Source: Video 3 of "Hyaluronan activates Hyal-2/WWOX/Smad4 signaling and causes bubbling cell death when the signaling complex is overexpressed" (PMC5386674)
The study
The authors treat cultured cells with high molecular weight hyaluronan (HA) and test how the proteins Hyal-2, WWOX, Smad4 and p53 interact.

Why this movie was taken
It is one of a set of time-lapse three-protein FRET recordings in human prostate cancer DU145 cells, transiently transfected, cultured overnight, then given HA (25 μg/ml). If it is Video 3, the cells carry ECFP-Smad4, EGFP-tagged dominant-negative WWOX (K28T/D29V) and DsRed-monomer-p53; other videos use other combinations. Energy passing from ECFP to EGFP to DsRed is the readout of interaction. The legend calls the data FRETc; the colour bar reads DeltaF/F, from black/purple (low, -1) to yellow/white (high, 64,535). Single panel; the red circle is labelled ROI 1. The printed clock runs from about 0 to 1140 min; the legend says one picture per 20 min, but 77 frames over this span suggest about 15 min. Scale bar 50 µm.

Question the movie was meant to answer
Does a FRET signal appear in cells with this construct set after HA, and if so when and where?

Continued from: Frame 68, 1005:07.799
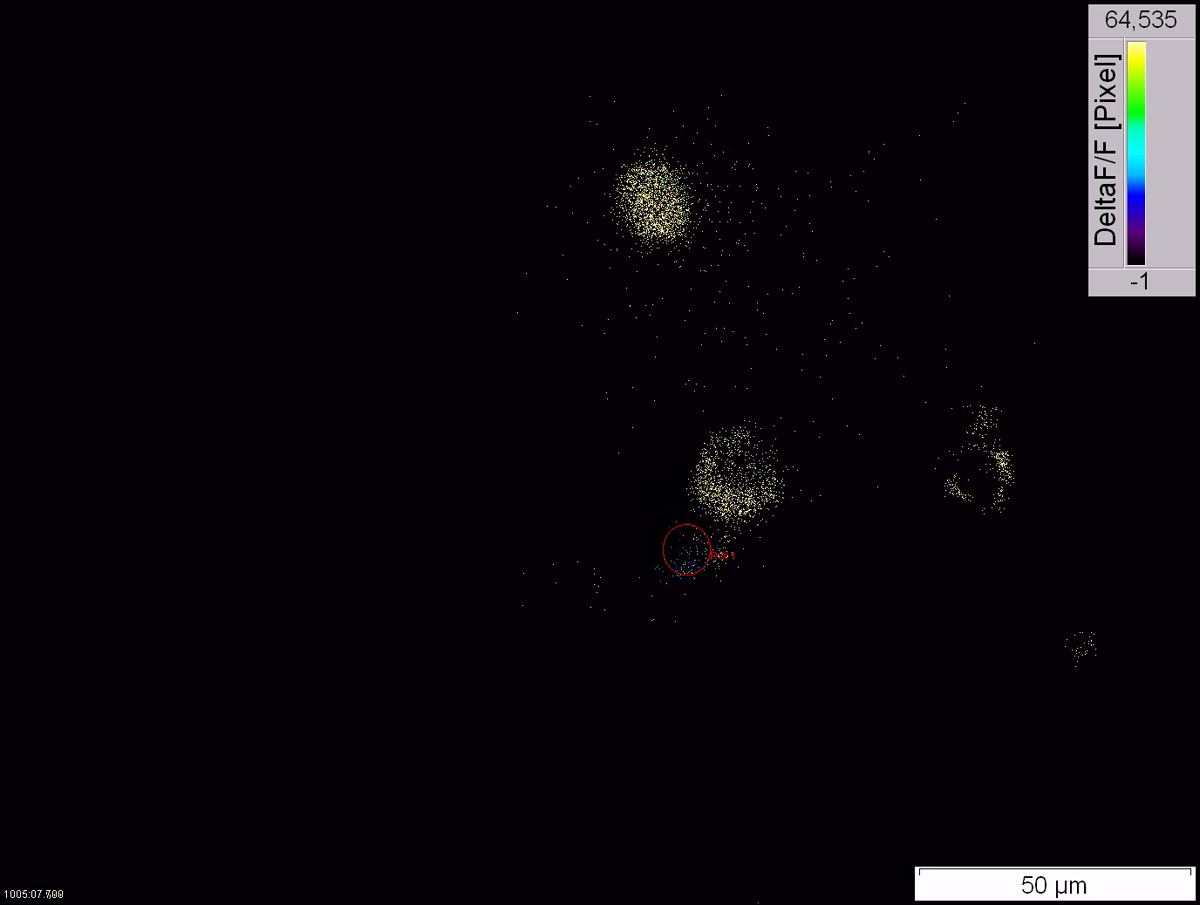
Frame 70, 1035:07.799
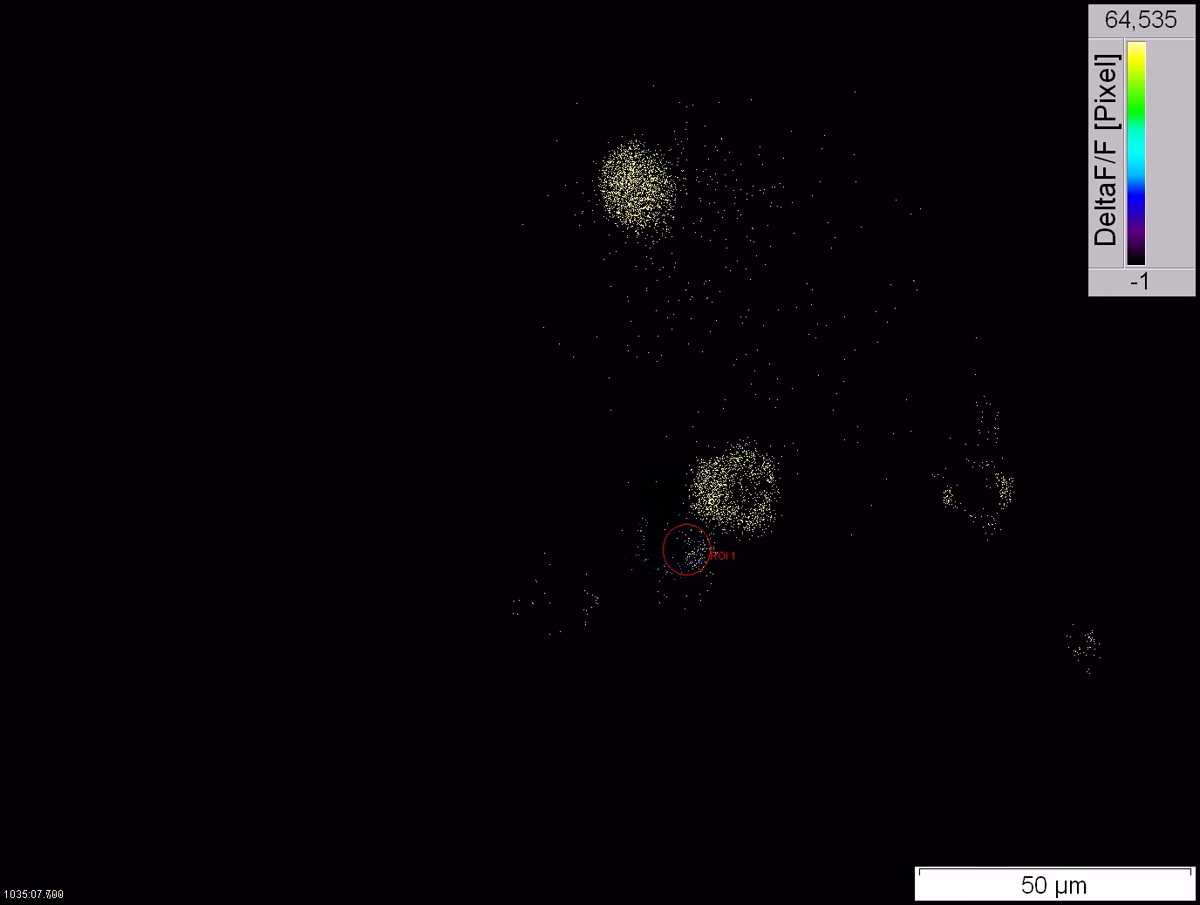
The two main DU145 cells go on rocking by a few micrometres. The ROI 1 cell's body shifts about 3 µm back toward the circle, and its dense region passes in two steps from the lower side to one flank, leaving a small sparse interior at the other. This makes a fixed site of tagged protein within the cell less likely than I suggested; a turning cell or redistributed thickness fits, though changing binding cannot be excluded.

The distant cell nearly stays put until 1020 min, then moves about 3 µm away from the ROI 1 cell with similar density, another reversal in its wobbling.

By 1035 min, low values form a loose arc around ROI 1. They could mark the margin of a separate cell, not part of the ROI 1 cell as I assumed.

The neighbour's ring fills slightly, then thins, while its weak centre persists, keeping a nucleus plausible but unproven.

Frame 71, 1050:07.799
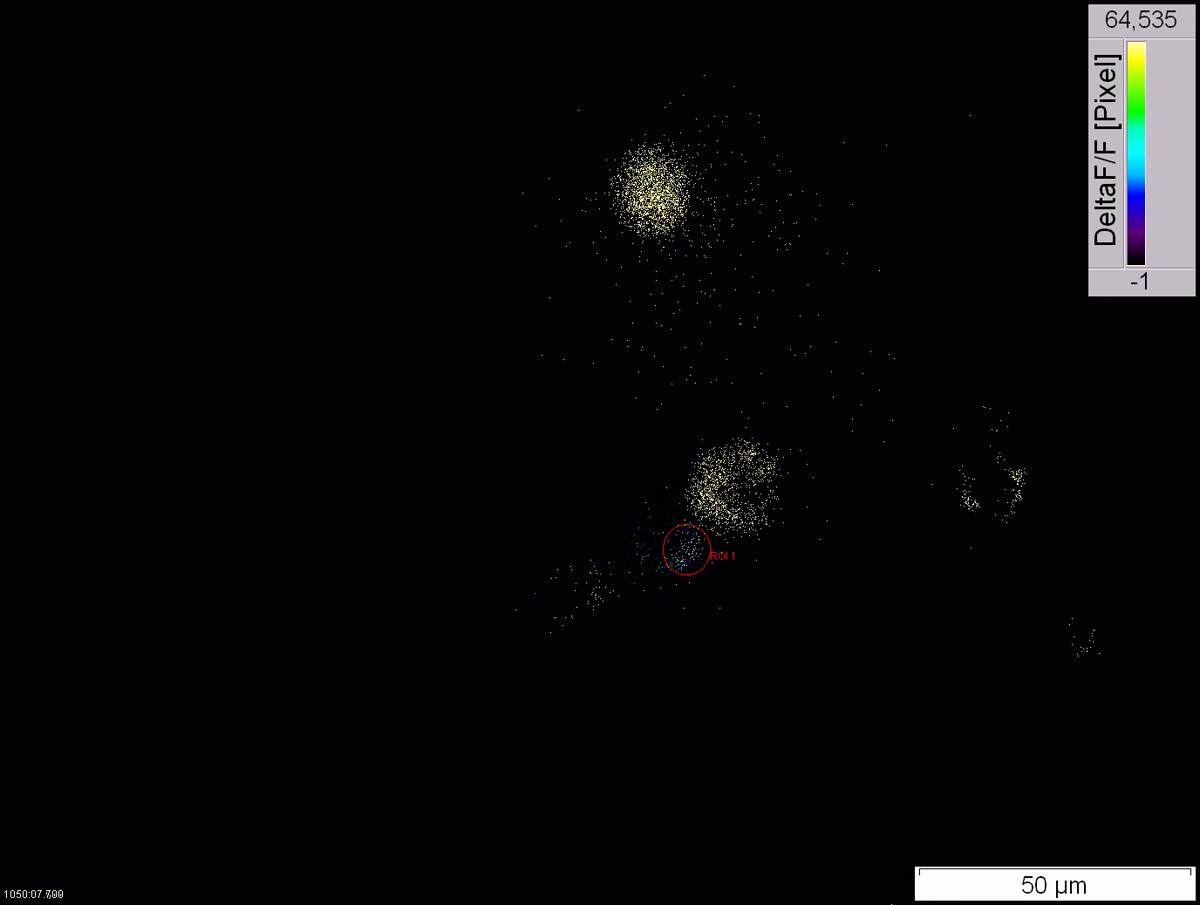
The distant cell reverses again, moving about 3 µm back toward the ROI 1 cell. Its signal now fades gradually from a dense core to a fuzzy rim, which fits a body thicker in the middle or slightly out of focus better than new binding at its centre.

The ROI 1 cell barely moves. Its dense flank stays put while the sparse interior opens toward the opposite flank, giving a C shape; thinning or a focus change there is likelier than a lasting compartment. Low values persist in ROI 1, but the arc around it loosens, so the separate cell margin I suggested gains no support.

The neighbour shifts about 2–4 µm outward and loses its lower margin, yet its weak centre moves along with it, keeping a nucleus plausible. The sparse cluster on the far side of ROI 1 becomes denser and stretches toward the circle, perhaps a protrusion or another cell.

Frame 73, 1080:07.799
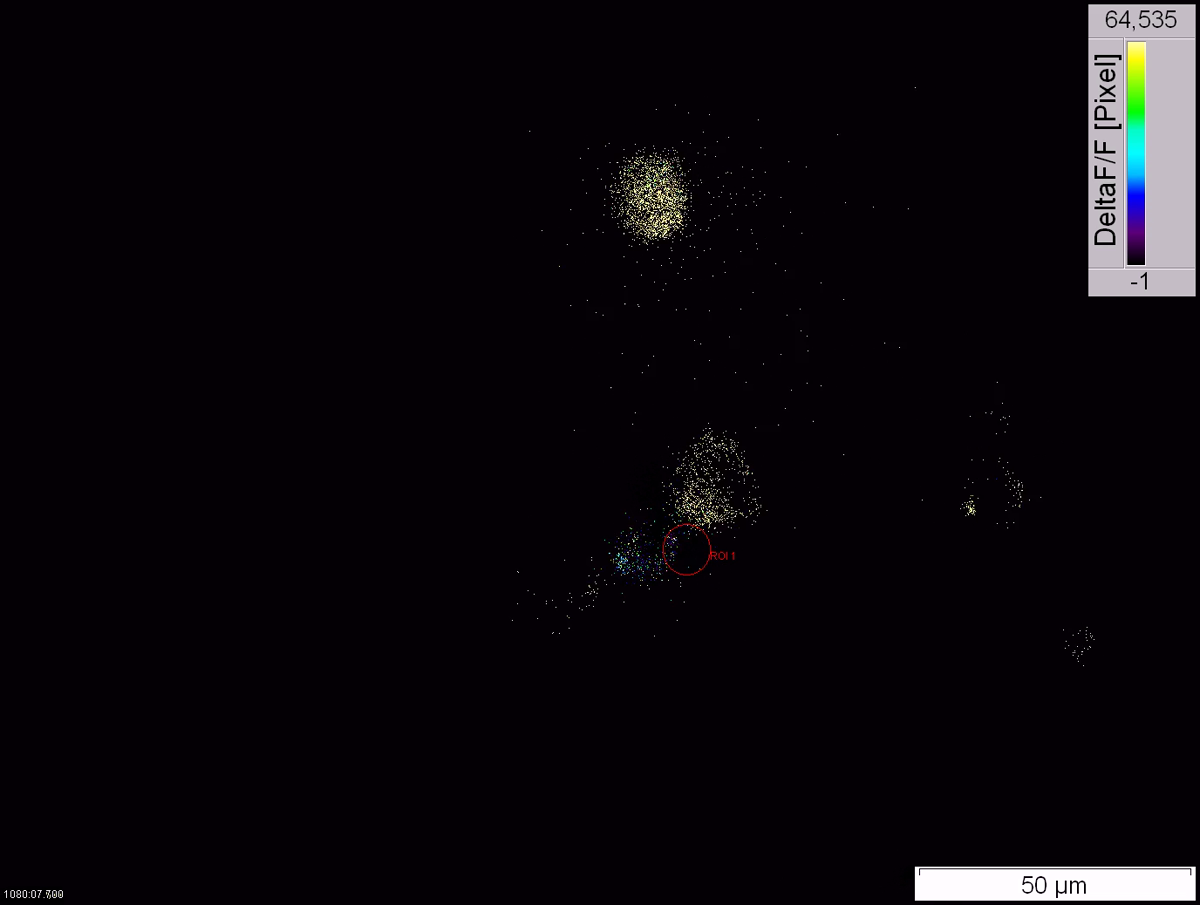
The low signal in ROI 1 leaves the circle, so it probably comes from a moving part of a cell and not, as I assumed earlier, from a part that stays at its baseline position. It shifts about 9–10 µm in two steps, emptying most of the circle by 1080 min and gathering near the sparse cluster, and it grows as it arrives. Values rise there and are highest in that cluster, beyond the area that signalled at baseline. That fits one protrusion or cell crossing from space bright at baseline into darker space, without needing stronger binding.

The ROI 1 cell moves about 4 µm in roughly the same direction, and its lit area falls by about a third, with the side facing the circle thinning least. The dense region is back where it lay before 1035 min, so a rocking body or changing focus fits better than a fixed site.

The distant cell stays within 1–2 µm with similar signal. The neighbour's ring thins around its weak centre, leaving a compact spot on the flank facing the ROI 1 cell.

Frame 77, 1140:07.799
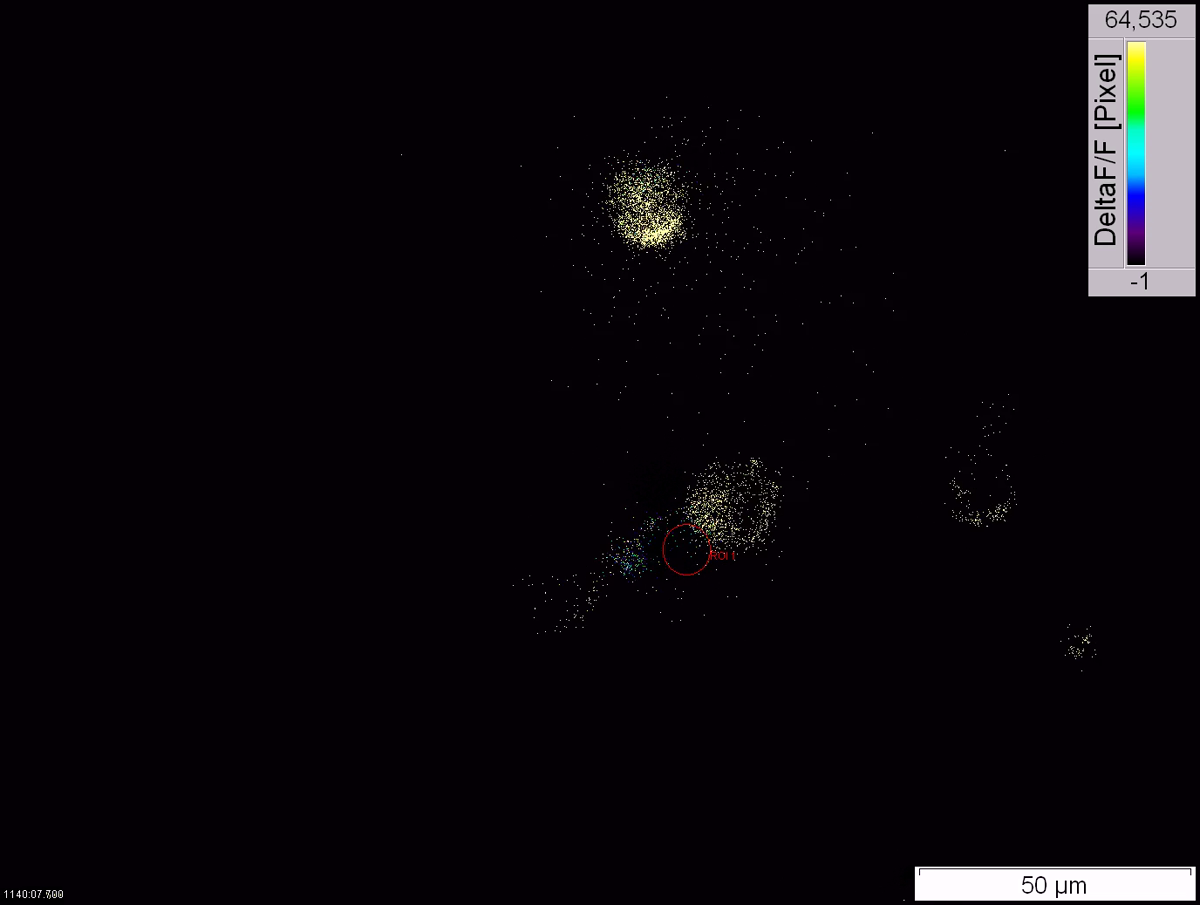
The two main DU145 cells still give a signal at 1140 min, about 18 h after the baseline pictures, but this shows only that fluorescent cells remain on ground that was dark at baseline; it is not evidence of a lasting three-protein complex. The distant cell barely moves (1–2 µm), yet a dense crescent builds from about 1110 min on its margin facing the ROI 1 cell. It grows more gradually than the 900 min band, so uneven protein is possible, but a thickening edge or entry into space dark at baseline remains likelier.

The ROI 1 cell shifts about 5 µm, mostly after 1110 min, ending against the circle. Its dense region swings to one flank, again suggesting a rocking body.

The low-value patch stays 9–10 µm from the circle's centre; it thins until 1125 min and then partly refills, so the crossing has stopped there. The sparse cluster beyond it becomes somewhat denser, in line with one body stretching outward from the circle, though separate cells remain possible. The neighbour loses its compact spot and becomes U-shaped around the same weak centre.

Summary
In other work, hyaluronan acts through receptors such as CD44 and Hyal-2, and with normal WWOX it builds a cytoplasmic Smad4/WWOX/p53 complex that causes membrane blebbing without death (PMC5138198); dominant-negative WWOX abolishes that signal (PMC5864757). This movie fits Video 3, the dominant-negative test. The DU145 cells stay near zero for the first three pictures and jump at 45 min, the same picture as in other recordings of the study, including a mutant-p53 control reported as not signaling. The step therefore marks the end of the baseline. Afterwards the signal follows moving cells: the ROI 1 cell leaves part of its starting ground, which falls below baseline by about 345–360 min, and its signal shrinks to sparse pixels by 540 min. The distant cell flickers between disc and crescent, with a dip shared with the ROI 1 cell at 510 min that it reverses within 15 min. Both cells brighten together at 660–690 min along with stray signal, which fits focus or detection better than binding. They then round and rock by a few micrometres between frames to 1140 min. A neighbour appears as a strip by 690 min and later becomes a broken ring.

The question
The movie does not show a hyaluronan-induced complex. Bright pixels do appear, from 45 min and lasting to 1140 min, in compact patches beside ROI 1, in a distant cell and in a weaker neighbour, while ROI 1 itself stays mostly sparse and low. Their onset is set by the baseline, and ΔF/F becomes huge wherever a cell enters space dark at baseline. The legend for Video 3 reports no signaling, and the authors warn of false positives from floating dead cells. In the study's tags-only recording, bright and ring-shaped patches appear as well, so this display alone cannot separate binding from its absence. Weak interaction cannot be excluded without the raw channels. The construct set is inferred from file order, and without outlines or a nuclear marker the compartment is unknown.

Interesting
1. The neighbour keeps a weak centre inside a changing ring from about 900 to 1140 min, and the centre moves with the ring. A nucleus with little signal would fit, but so would a thin or out-of-focus cell, and ring-shaped patches also occur with tags alone, so no complex is needed. Confidence is low to moderate. A nuclear dye, confocal stacks and raw channels would test this.

2. Low values in ROI 1 move about 9–10 µm by 1080 min and become brighter beyond the area that signalled at baseline. A protrusion or cell crossing from bright into dark baseline would give this without any change in FRET. Confidence is moderate. Recording raw FRET before treatment, with acceptor bleaching, would test it.

3. The main cells round and rock without sustained migration. Hyaluronan may alter adhesion, or protein overexpression or light may stress the cells. Confidence is moderate for the rocking, low for its cause. Brightfield imaging with viability dye, CD44 blockade and untreated or untransfected controls would test this.

